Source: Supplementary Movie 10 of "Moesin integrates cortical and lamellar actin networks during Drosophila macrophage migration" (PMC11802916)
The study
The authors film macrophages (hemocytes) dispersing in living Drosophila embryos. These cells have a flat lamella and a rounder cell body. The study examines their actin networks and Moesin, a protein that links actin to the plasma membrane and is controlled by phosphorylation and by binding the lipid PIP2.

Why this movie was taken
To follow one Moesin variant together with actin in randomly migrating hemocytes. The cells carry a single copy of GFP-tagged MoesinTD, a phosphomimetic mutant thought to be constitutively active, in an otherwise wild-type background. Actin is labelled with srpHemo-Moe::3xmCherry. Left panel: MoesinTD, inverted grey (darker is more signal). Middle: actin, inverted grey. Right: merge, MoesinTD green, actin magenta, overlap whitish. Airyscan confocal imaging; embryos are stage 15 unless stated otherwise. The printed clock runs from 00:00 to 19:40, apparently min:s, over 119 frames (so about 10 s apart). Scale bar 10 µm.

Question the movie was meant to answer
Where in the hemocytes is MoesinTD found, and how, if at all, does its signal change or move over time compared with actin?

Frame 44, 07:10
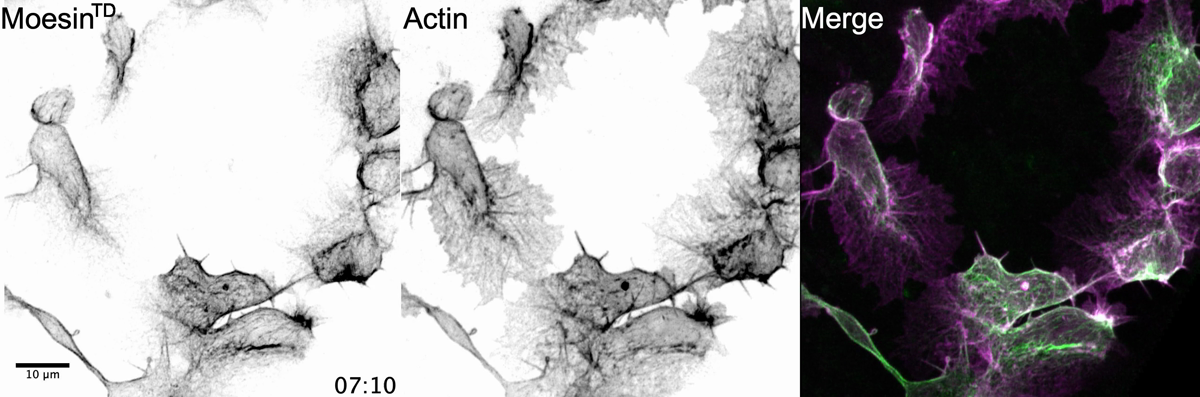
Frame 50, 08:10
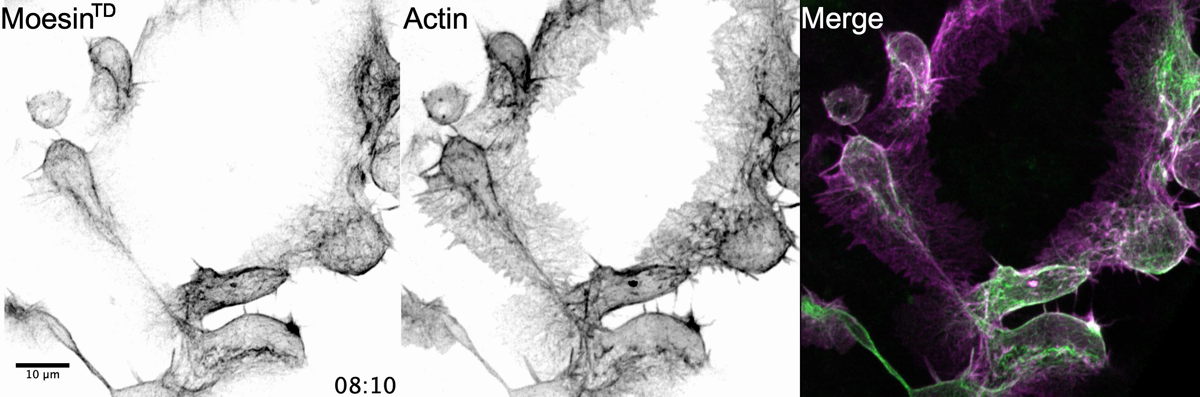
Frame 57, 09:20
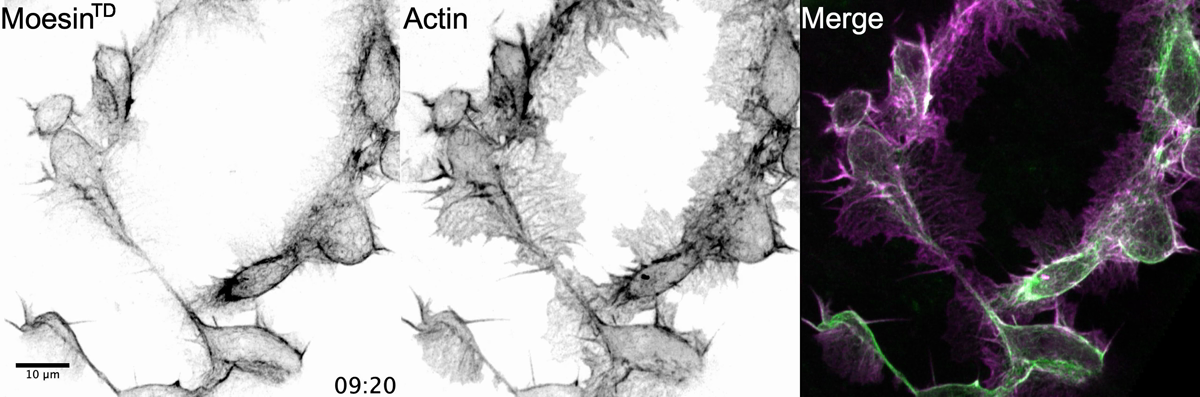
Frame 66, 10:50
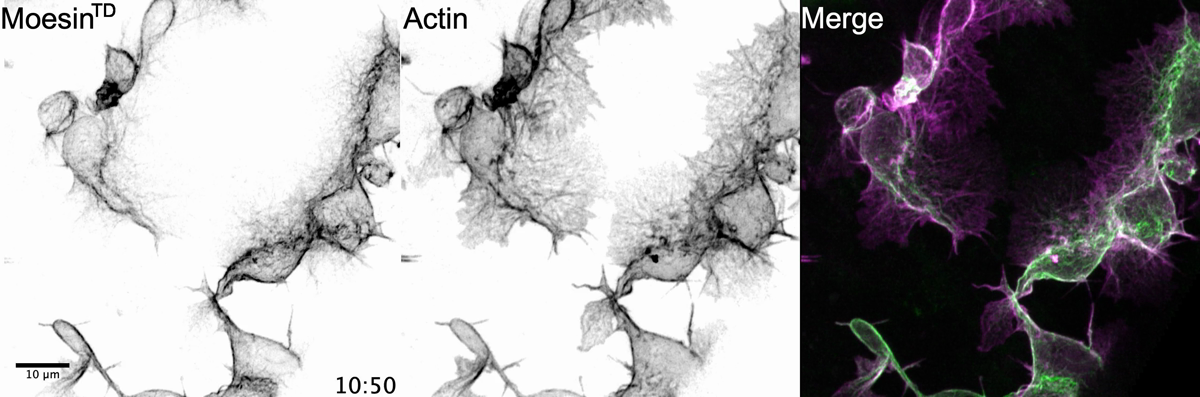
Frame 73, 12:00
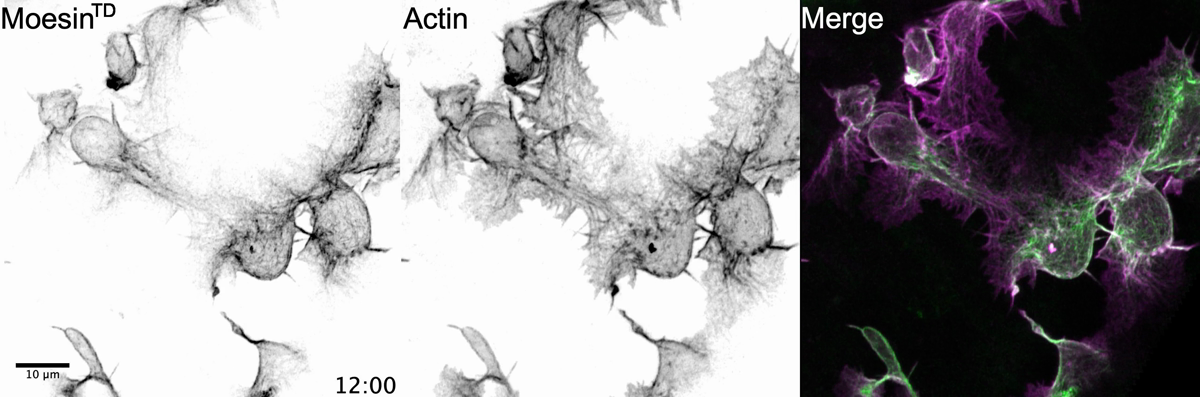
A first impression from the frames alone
MoesinTD outlasts the actin condensation that it joins. Seen: both markers gather in a focus at the central cell's pole by about 08:40. The actin then spreads out, while a MoesinTD-rich patch remains and widens to 09:20. In the lower right-hand cell, a radiating focus of both markers at 09:30-09:40 smooths out in actin by 10:40 but leaves a MoesinTD patch. Two cells therefore show the same order: recruitment together, then slower loss of the linker. Local thickness should affect both channels, so it does not readily explain the changing ratio. Inference: the always-open mutant may leave membrane more slowly than filaments turn over, giving a short-lived memory of recent contraction. Competition between MoesinTD and the Moesin-based actin reporter is an alternative.

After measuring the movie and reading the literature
Active Moesin outlasts actin in two clumps
In two fly macrophages, a permanently active form of the membrane linker Moesin gathered with actin in a short-lived clump and then faded more slowly than the visible actin, but across the movie this is not clearly more than the linker's known build-up towards the cell body, and normal Moesin could not be checked.

What could not be tested comes first. No time-lapse of wild-type Moesin with actin is supplied, no unrelated actin probe was used beside MoesinTD, and exchange was measured only in lamellae. The movie cannot show that the mutation, or slow release, causes anything described here.

Macrophages in the fly embryo carry an actin sheet at the front and an actin cortex around the cell body, tied to the membrane by Moesin. The reader saw two clumps where permanently active Moesin and actin gather together and actin then leaves first. Both are real. In the central cell the markers rise together to frame 53; over the next 70 s actin drops by about a quarter while MoesinTD hardly moves. Some of that plateau is clipping, but at equal, unclipped MoesinTD brightness actin is lower on the way down, from 24 of 25 starting points. In the right-hand cell the lasting patch lies about 4 µm from the first clump, on the body. There MoesinTD halves in 28 s and actin in 15-18 s, and all 25 starting points agree.

Is it general? Among 187 tracked foci MoesinTD falls later in 123, with a small mean asymmetry of 0.056. But random points inside cells give 0.040 +/- 0.015, and the 72 foci whose background ratio does not drift give 0.031 +/- 0.023, not significant. Foci drifting towards higher MoesinTD carry most of the effect. The simplest reading of the movie-wide tendency is material moving rearward along the MoesinTD gradient that the authors already plot, perhaps with reporter bleaching. Six of the 12 strongest foci show a clear lag, one the reverse.

For the two clear foci, retention is the best guess. MoesinTD exchanges more slowly than wild type, but its half-life of about 5.5 s is short beside the patch's lifetime, so unbinding alone is not enough unless exchange is slower on the body. Clusters of the equivalent ezrin mutant hold actin for tens of seconds in vitro, a possible route that is untested here. Competition with the Moesin-based reporter remains open. 'Memory of contraction' lacks support: contraction was not measured, and the paper's own stills show MoesinTD patches both with and without bright myosin.

The paper reports pulses, flow, gradient and slower exchange, but nothing I opened compares the timing of loss. The finding is two well-measured examples, not a rule. The deciding experiment is wild-type and active Moesin with an unrelated actin probe at 1-2 s intervals, plus FRAP in body foci.

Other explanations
1. Rearward transport along the standing MoesinTD gradient (30%). For: published gradient and flow; event 2 patch lies 4 µm bodyward; the population effect follows ratio drift (0.103 upward, -0.053 downward) and is matched by random points. This probably explains most of the movie-wide tendency. Against, for the two foci: the event 2 body patch returns to a low MoesinTD level, with large gaps from all 25 start points.

2. Competition between MoesinTD and the Moesin-based actin reporter (12%). For: actin signal undershoots while MoesinTD is high in event 2. Against: it stays at 75-77 after MoesinTD leaves, and both rise together. Not excluded.

3. Membrane-proximal cortex outliving bulk actin, independent of the mutation (13%). For: MPAct flashes in Movie 6. Against: no significant lag there, sampling too slow.

4. Clipping, bleaching, channel timing or z-projection (5%). Clipping inflates event 1. Median actin display falls 121 to 78 over the movie, too slow for these events, though it may add to the random-point asymmetry. A channel delay would shift rises as well as falls; average rises coincide. Different z layers in event 2 cannot be excluded.

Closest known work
PMC11802916 (opened, source): same cells and mutant; reports pulses, gradient, advection and slower lamellar exchange. Left as new: slower MoesinTD than actin loss in two foci.
PMC9355349 (opened), nearest outside the source: ezrin-T567D clusters remain on actin for tens of seconds and slide, in vitro. Differs: retention on filaments, not after visible actin disperses, and no cells.
PMC9206115 (opened): RGA-3/4 and myosin-2 out of phase with F-actin in oocyte waves; same type of result, other proteins.
PMC7013973 (opened by keyword): ezrin T567 mutants; no turnover passage found; it cites Fritzsche 2014 and Coscoy 2002, likely prior art that I did not open.
PMC10238861 (title and abstract only): advection of PAR proteins.
Ten searches found no phosphomimetic ERM protein outlasting actin foci.

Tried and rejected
A movie-wide rule: withdrawn, since random points give 0.040 +/- 0.015 against 0.056 for foci and drift-free foci are not significant. My earlier reading that both markers decay together at the event 2 edge: corrected, there is a small gap there too. Fixed-window maxima: they hopped between places in event 2. Clipping as the whole cause: rejected for the two foci. Channel delay: rejected because average rises coincide. Restriction to cell bodies: not supported, asymmetry was largest where the earlier MoesinTD/actin ratio was lowest (0.09, 0.043, 0.033). Other triggers (MoesinTD alone 0.064, 101 of 159; actin alone 0.066, 154 of 230) give the same sign but share the drift problem. Movie 6 as a timing control: too slow.

